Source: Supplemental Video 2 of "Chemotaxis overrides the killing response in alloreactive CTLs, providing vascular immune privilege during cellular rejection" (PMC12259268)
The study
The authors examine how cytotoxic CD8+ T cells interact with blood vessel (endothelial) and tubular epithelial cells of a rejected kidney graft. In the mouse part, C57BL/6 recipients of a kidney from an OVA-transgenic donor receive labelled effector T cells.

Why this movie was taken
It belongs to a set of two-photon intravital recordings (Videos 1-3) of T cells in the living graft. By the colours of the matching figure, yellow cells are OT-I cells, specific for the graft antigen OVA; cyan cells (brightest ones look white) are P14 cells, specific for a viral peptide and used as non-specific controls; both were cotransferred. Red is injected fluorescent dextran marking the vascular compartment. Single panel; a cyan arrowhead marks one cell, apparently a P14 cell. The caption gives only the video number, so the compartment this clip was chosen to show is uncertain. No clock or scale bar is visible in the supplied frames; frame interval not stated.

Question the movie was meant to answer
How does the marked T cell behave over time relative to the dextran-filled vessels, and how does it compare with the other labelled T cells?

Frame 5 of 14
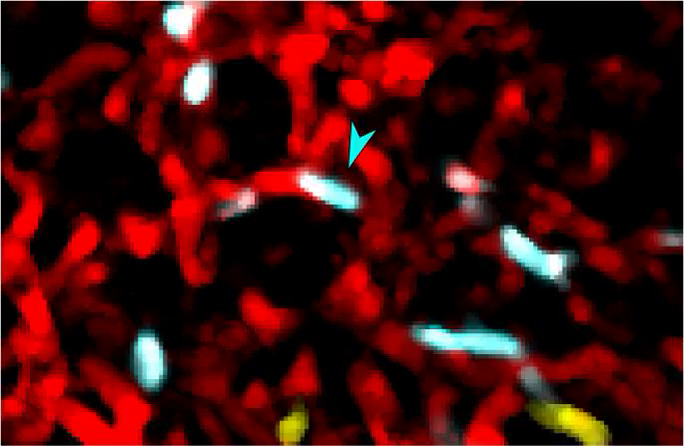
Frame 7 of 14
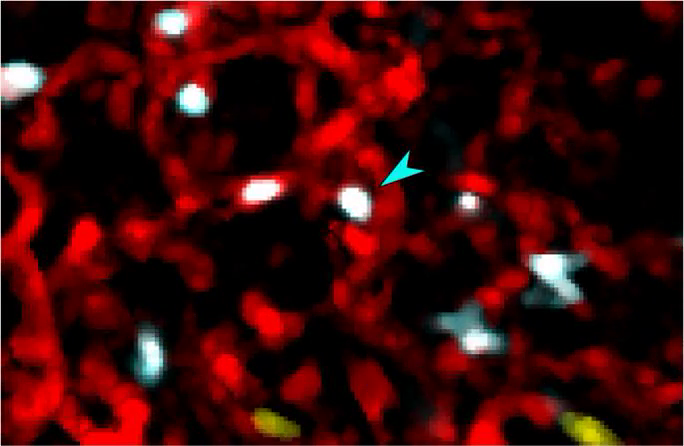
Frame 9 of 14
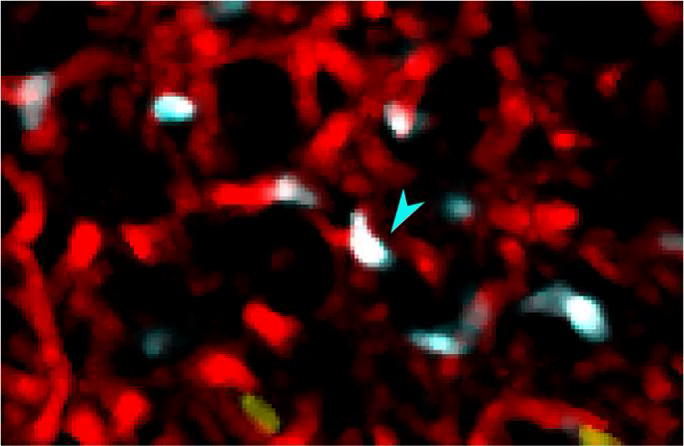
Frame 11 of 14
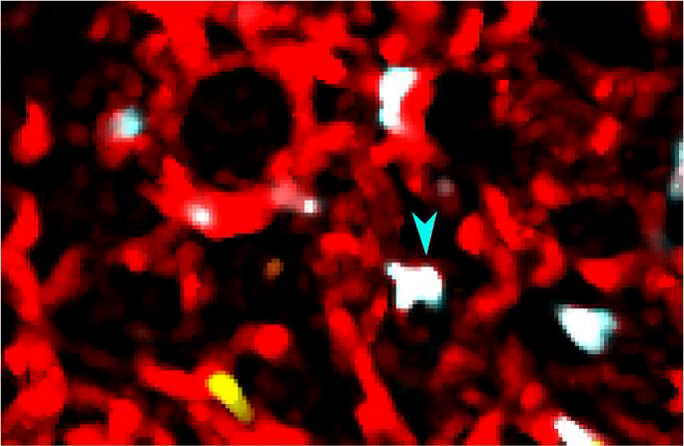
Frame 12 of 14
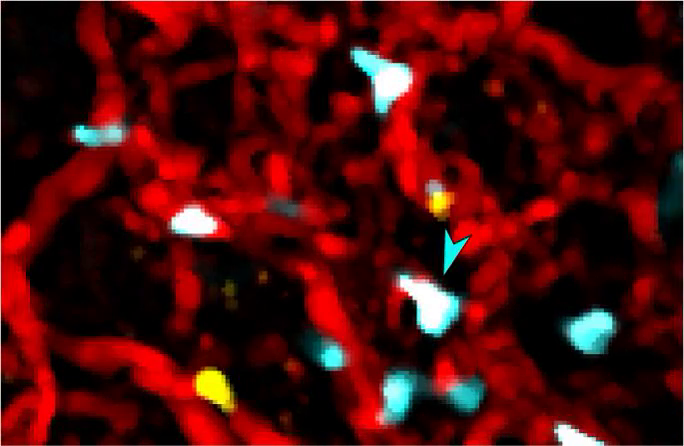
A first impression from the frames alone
Dextran changes sides of the follower P14 cell: first ahead of it, then only behind it, as if the cell had become a plug. Seen: in frames 5-6 a dextran-filled segment lies between the follower and the marked cell. From frame 7 the stretch ahead of the follower toward the old junction is largely dark, although it held dextran in frames 1-2. Dextran then lies behind the follower, ends abruptly at it, and looks fuller and wider by frames 10-11. Established: an activated T cell can fill a peritubular capillary, and leukocyte plugging occurs in other tissues. Inference: plasma trapped between two cells may drain once the marked cell leaves, after which the stalled follower blocks refilling. Non-specific T cells could thus cause local no-reflow. Depth change is the main alternative, because dextran also brightens field-wide at frame 11.

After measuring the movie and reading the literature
Dextran swaps sides of a capillary T cell
In one event, plasma dye around a T cell moving along a small kidney-graft vessel is bright first in front of the cell and then behind it; the refilling behind fits the cell simply passing through, and the clip cannot show whether the dimming ahead is blocked flow or a shift in imaging depth.

What cannot be tested comes first: the plug claim needs red-cell flow and adjacent depth planes, and the clip has neither. The event is one cell in one movie.

The observation is about half right. Two P14 cells follow one another along a capillary arc. With cell pixels excluded, dextran just ahead of the follower falls from 242 to 75 between frames 6 and 9, while dextran behind rises from 117 to 252. That reversal is measurable; cell-free vessel pairs reverse in only 21 of 758 cases.

The stalled-plug reading does not follow. The follower is moving 10-15 px per roughly 30 s frame while the segment ahead darkens, and slows only later. The 'filling' behind is a return to the 241-249 present in frames 1-5, after a dip while the cell passed. The side branch at the old junction stays filled in frames 6-11, although this does not exclude a block limited to the arc. The dimming ahead is not special to the cell: 4 of 15 nearby bright patches without cells lose as much by frame 9, after a step at frame 6-7 that is visible across the field, where 18% of bright cell-free patches fall by more than half against 3-10% at other steps.

Several measurements go against a pure imaging-depth explanation. By frame 9 the loss is local: median remaining dextran is 0.50 within 130 px but 0.93 at 130-260 px. The gain behind is matched by 0 of 29 nearby dim patches. Some of the losing patches lie in a vessel that joins the arc, so shared perfusion is possible. The arc also looks wider in frames 10-11 (36-46 px against about 20), though a second strip overlaps it and frame 11 brightens throughout.

I therefore favour a mixture: a space-filling cell passing through, plus a neighbourhood dimming whose cause, depth or perfusion, is unresolved. Cause and mechanism are inferred. A likeness appears at one antigen-specific OT-I cell in Movie 1, so nothing here points to non-specific cells in particular.

The paper uses the clip as its intravascular P14 example (Fig. 3C) and reports speed and arrest, not obstruction. Its Fig. 2 micrograph shows a CTL in a peritubular capillary with open lumen beside it. Capillary blockage by crawling leukocytes is already shown with perfusion tests in skin (PMC4192594) and by lodged leukocytes in brain (PMC8833245). What remains is one untested kidney-graft example. Z-stacks and red-cell line scans on both sides of the cell would settle it.

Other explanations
1. Moving or transient plug, with plasma trapped between two cells (about 15%). For: sharp dextran edge at the cell; reversal in only 2-3% of cell-free pairs; gain behind unmatched nearby; local rather than field-wide loss. Against: the cell is moving when the loss occurs; 4 of 15 nearby cell-free patches lose as much; the side branch stays filled; static dextran is not flow. A filled side branch does not by itself exclude a block limited to the arc. 
2. Neighbourhood perfusion dip not caused by the cell (about 12%). For: near losses exceed distant ones, and connected cell-free vessels dim together. Against: part of the step at 6-7 is field-wide. 
3. Pure depth or display artefact (remaining few per cent). Cell pixels were excluded, and the gain behind does not follow the field; red saturates near 254, so true gains are hidden. 
4. Vessel widening by back-pressure (included in rival 1, weak). Width rises from about 20 to 36-46 px while controls do not, but an overlapping strip and the frame 11 brightening can account for it.

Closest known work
Nearest: PMC4192594 (opened), neutrophils crawling in skin capillaries impair perfusion; about 35-40% of capillaries near the infected bead occluded, by injected albumin and CD31. Same: leukocyte crawling in a capillary with plasma tracer missing. Differs: neutrophils, infection, skin, a proper perfusion test. Left as new here: at most one T cell in a kidney graft with one-sided dextran, with no perfusion test. 
PMC8833245 (opened): 11.9% of brain capillaries plugged by leukocytes, some CD3+, after CAR T treatment; brief stalls were excluded as normal. Differs: brain, flow tested. 
PMC5821889 (opened): CD4 T cells crawl in glomerular capillaries; it cites CD8 crawling in renal interstitial vessels. No plug claim in the passages read. 
PMC4102563 (opened): leukocytes in brain vessels in malaria; obstruction judged unlikely to explain slowed monocytes. 
PMC12128961 (abstract only): peritubular perfusion defects by video-rate angiography after cisplatin, the kind of test needed.

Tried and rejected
My first reading, that depth change explains most of it: weakened by the distance count, which shows the loss by frame 9 to be local and the gain behind unmatched. Two cell-free segments beside the arc fall as much (234 to 19, 228 to 65), but they were chosen after seeing them fall, so the 4 of 15 count replaces them. Automatic end-asymmetry: at least 0.4 in 42% of 50 usable cell-frames in Movie 2 and 46% of 121 in Movie 1, so one-sided dextran is common; ends were not ordered by travel direction, so it cannot test reversal. Frame correlations: none duplicated; the view changes strongly at 10-12 (0.64, 0.53), so frame 11 is unsafe. Movie 1 fixed boxes: leading side bright in frames 12-16, trailing side in 26-28, qualitative only; other frames are dim on both sides.

